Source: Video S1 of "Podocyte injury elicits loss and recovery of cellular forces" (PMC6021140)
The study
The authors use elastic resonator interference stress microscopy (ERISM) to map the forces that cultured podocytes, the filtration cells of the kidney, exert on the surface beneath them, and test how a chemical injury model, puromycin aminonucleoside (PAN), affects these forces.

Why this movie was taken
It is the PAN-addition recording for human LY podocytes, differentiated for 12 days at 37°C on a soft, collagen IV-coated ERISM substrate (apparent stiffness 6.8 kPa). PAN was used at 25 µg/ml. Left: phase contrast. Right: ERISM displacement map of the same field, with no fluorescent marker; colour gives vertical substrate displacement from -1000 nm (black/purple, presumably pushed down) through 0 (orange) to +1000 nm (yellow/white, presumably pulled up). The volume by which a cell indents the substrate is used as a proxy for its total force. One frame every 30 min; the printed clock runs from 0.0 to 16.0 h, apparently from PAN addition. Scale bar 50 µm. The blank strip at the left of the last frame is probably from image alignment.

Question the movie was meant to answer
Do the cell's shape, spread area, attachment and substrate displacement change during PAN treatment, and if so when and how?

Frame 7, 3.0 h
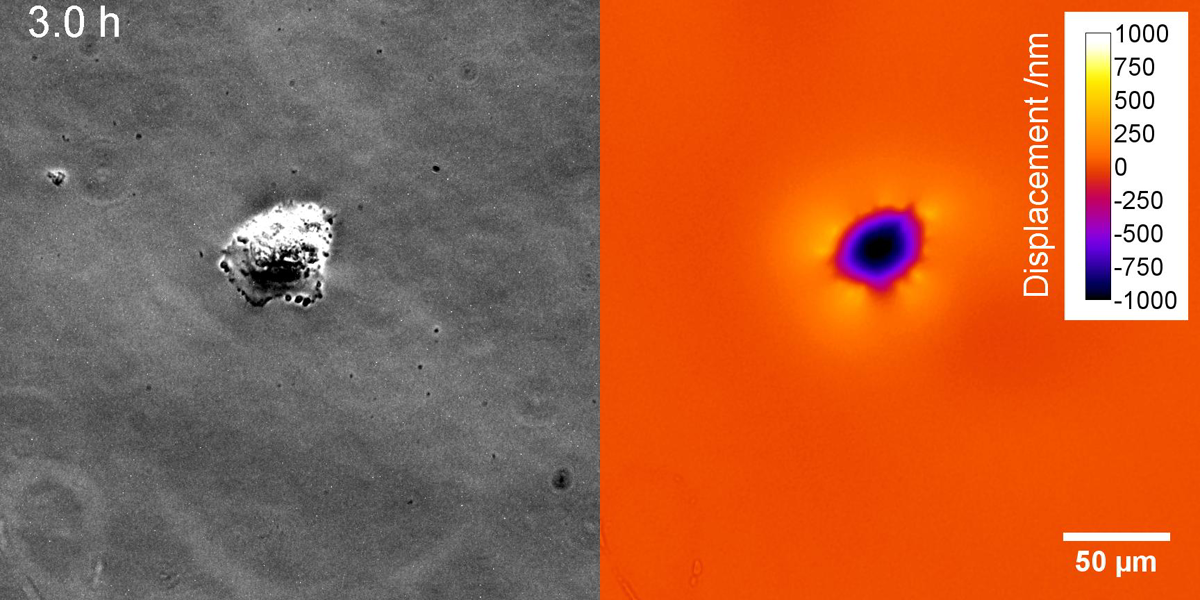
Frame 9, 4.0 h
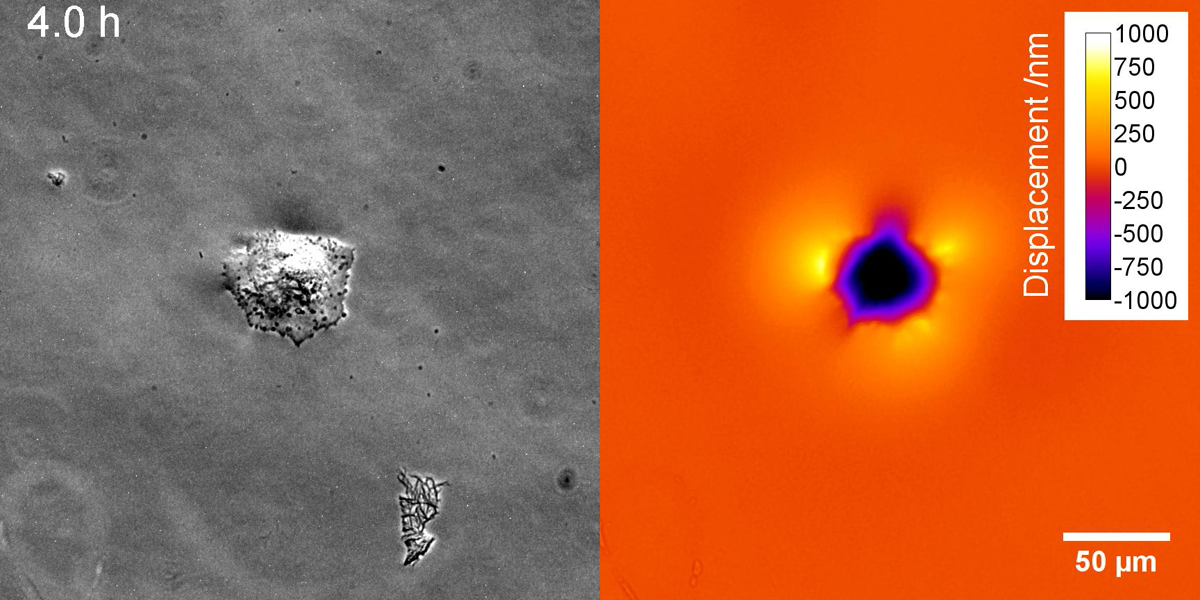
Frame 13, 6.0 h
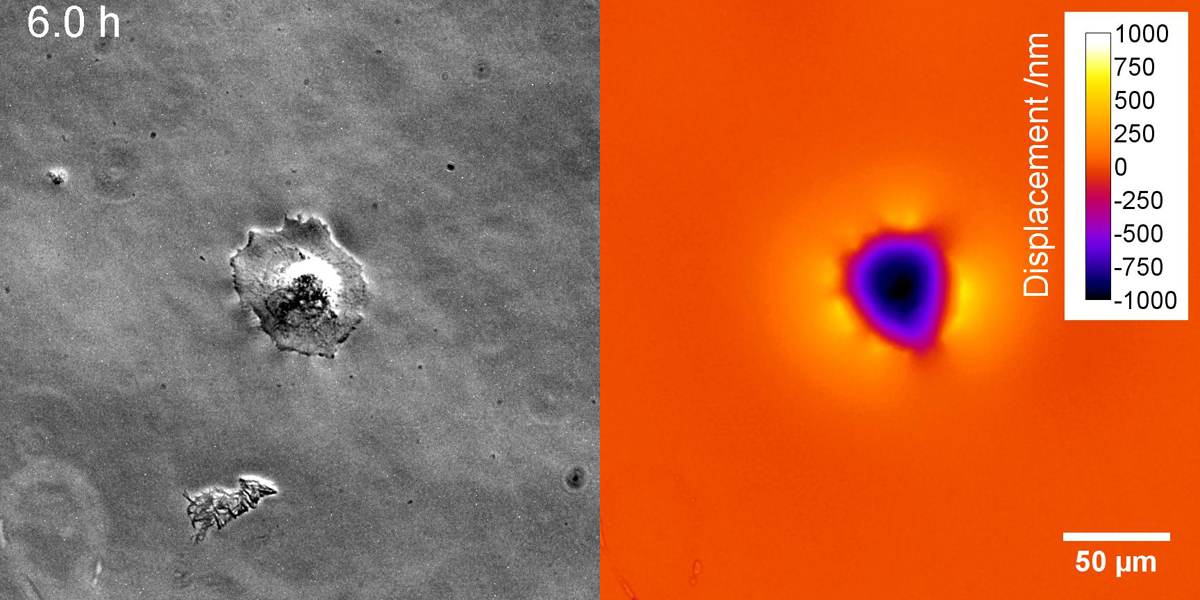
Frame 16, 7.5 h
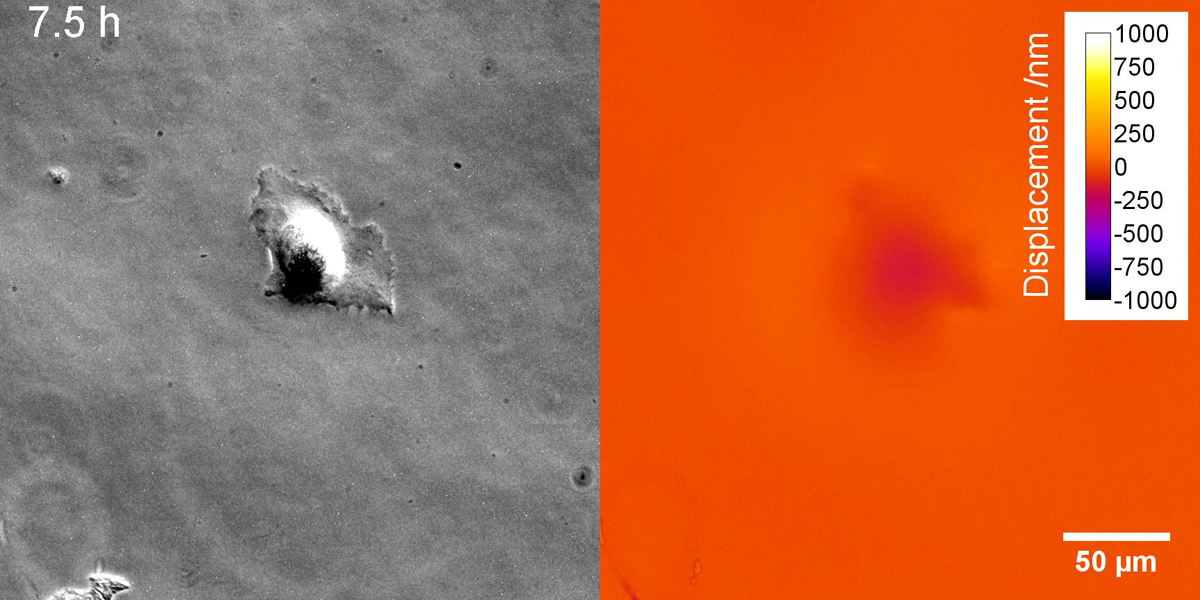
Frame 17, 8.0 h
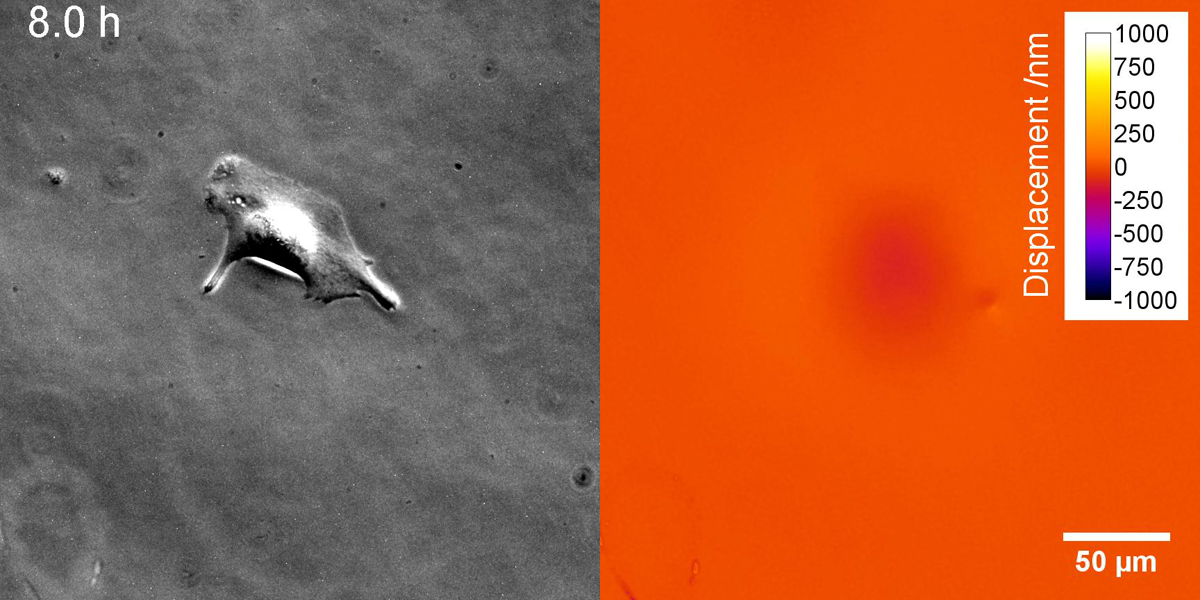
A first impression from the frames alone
The cell changes its architecture before force collapses. Seen: at 5.0 h the cell is angular, with a low, granular body and dark beads along its margin. By 5.5 h it has a smooth, finely scalloped lamella around a distinct central mound, while the pit is still deep and off scale and the flanks are still lifted. The pit becomes shallower at 6.0 h and its floor has roughly halved by 6.5 h, when the mound is a smooth, steep ridge. The notes stress that force loss precedes the major outline change, but an earlier switch in surface and body architecture seems to come about 0.5-1 h before the collapse. Inference: cortical or apical actin that flattens the body may be reorganised or lost first, letting the nuclear region bulge upward, and basal contraction may fail afterwards. It could be an early sign of the transition. Alternatives are ordinary spreading, or a phase-contrast change caused by focus or a thicker body.

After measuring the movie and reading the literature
Podocyte stops blebbing as force passes its peak
In one drug-treated kidney cell, surface blisters gave way to a smooth rim and central mound about an hour before its grip on the surface collapsed, but the blisters had been clearing for hours, the cell looked like this at the start, and during washout the same look came with rising grip.

What is missing comes first. There is one filmed LY cell under PAN, no vehicle movie, and no actin, myosin or height signal. Cause and mechanism are untested.

The description holds in that cell. Between 5.0 and 5.5 h a granular, beaded body becomes a smooth scalloped lamella around a mound while the pit is still deep. Relief ratio jumps from 1.00 to 1.71; pit volume is still 96% of peak, and the steep fall comes at 6.0-7.0 h (1386 to 458 um3). Extrapolating the off-scale floor does not change this, and the paper's trace also peaks near 5 h.

Reading it as an early sign of failure is weaker. The beads look like blebs, which the paper says PAN causes. They are almost absent at 0 h, peak at 2.0-2.5 h (2.5 per 100 um2) and fall irregularly to 0.76-1.21 by 4.5-5.0 h while force and area grow. The texture change at 5.5 h is thus largely the end of a longer decline. The cell at 0 h already has lamella and mound, and its force later nearly doubles. In washout, an LY cell with the same look gains force, 138 to 622 um3 over two hours.

A direct test gives a split result. In the PAN movie 3 of 3 domed, bead-poor frames precede lower force one hour later, against 2 of 10 others; the 0 h frame is also followed by a dip (865 to 558). That favours the first reader, though these are consecutive frames of one cell. In washout only 2 of 5 domed frames precede a fall, against 4 of 7 others. Beads track force in washout (rho 0.81) but not under PAN (0.02), so loss of blebs with loss of tension remains possible.

In 3 of 3 mouse cells examined at 10-min steps, no bead clearing and doming came first. In the lower cell force is near zero by 4.7 h and rounding follows. In the left cell force falls mostly at 7.5-8.5 h (193 to 53 um3); a distinct mound is clear at about 8.7-9.0 h. In the right cell a clearing opens at about 3.3 h, just before force falls: a different shape change at or before force loss.

A small focus shift is possible, but another frame with the same particle width shows beads plainly.

Best account: respreading after a blebbing phase, followed by force loss. Bleb-to-lamella change is known. What remains new is only its timing against force in one cell.

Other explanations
1. First reader: apical/cortical actin fails first, nucleus bulges, basal force fails later. For: mound step at 5.5 h, steep loss at 6.0-7.0 h; 3 of 3 domed S1 frames precede a fall. Against: S2 shows the look with rising force; 0 of 3 S3 cells show it first; 0 h domed state is followed by a dip, then a near doubling. Mechanism untested. About 13%.
2. One event: PAN lowers contractility, so blebs stop and force starts to fall together. For: peak near 5 h in pixels and in Fig. 5B green; by 5.5 h uplift -8%, off-scale area -29%; S2 beads-force rho 0.81; blebs are driven by the contractile cortex (PMC3989058, abstract). Against: the 5.5 h decline is within variation; S1 rho 0.02; blebs cleared earlier while force rose. About 18%.
3. Focus or display: contrast varies per frame, particle width 1.75 to 2.15 px; but frame 9 has that width with clear beads, clearing spans several frames and the outline changes. About 4%.

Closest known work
Nearest: PMC6021140 (opened), same cell; blebbing, force rise and loss reported. Left as new: only the timing of bleb clearing and doming against force, in one cell.
PMC4773234 (opened): newly seeded precursors show blebs only, later blebs with lamellipodia, linked to spreading. Same kind of change; no PAN or force maps.
PMC12159891 (opened): ERISM in mouse podocytes after nephrin clustering; no PAN bleb or dome timing in passages read.
PMC3989058 (abstract only): contractile cortex drives blebs.
PMC5974301 (abstract only): fewer apical actin cables, taller nuclei; not podocytes.

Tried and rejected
First S2 displacement mask was wrong (scale bar and baseline) and was redone. In S2 the cell later moves into the scale-bar and legend area, so a check volumes there are unreliable; a check keeps only frames with under 8% of the cell hidden (12 frames, in gaps). Whole-cell relief was dropped because blebs dominate it; the inner/outer ratio is noisy (0.97-2.66), and the 1.4 and 0.7 cut-offs were chosen after seeing the data. Dome ratio against next-hour change: S1 rho -0.52, p 0.07; S2 rho 0.24, p 0.44 (frames not independent). S3 box relief is contaminated by debris and changes weakly, so S3 timing rests on images. Shallow pit after 7.5 h not used as force: it stays behind as the cell moves 14-54 um away. Searches found no report of doming or bleb clearing predicting force loss; the index is limited.

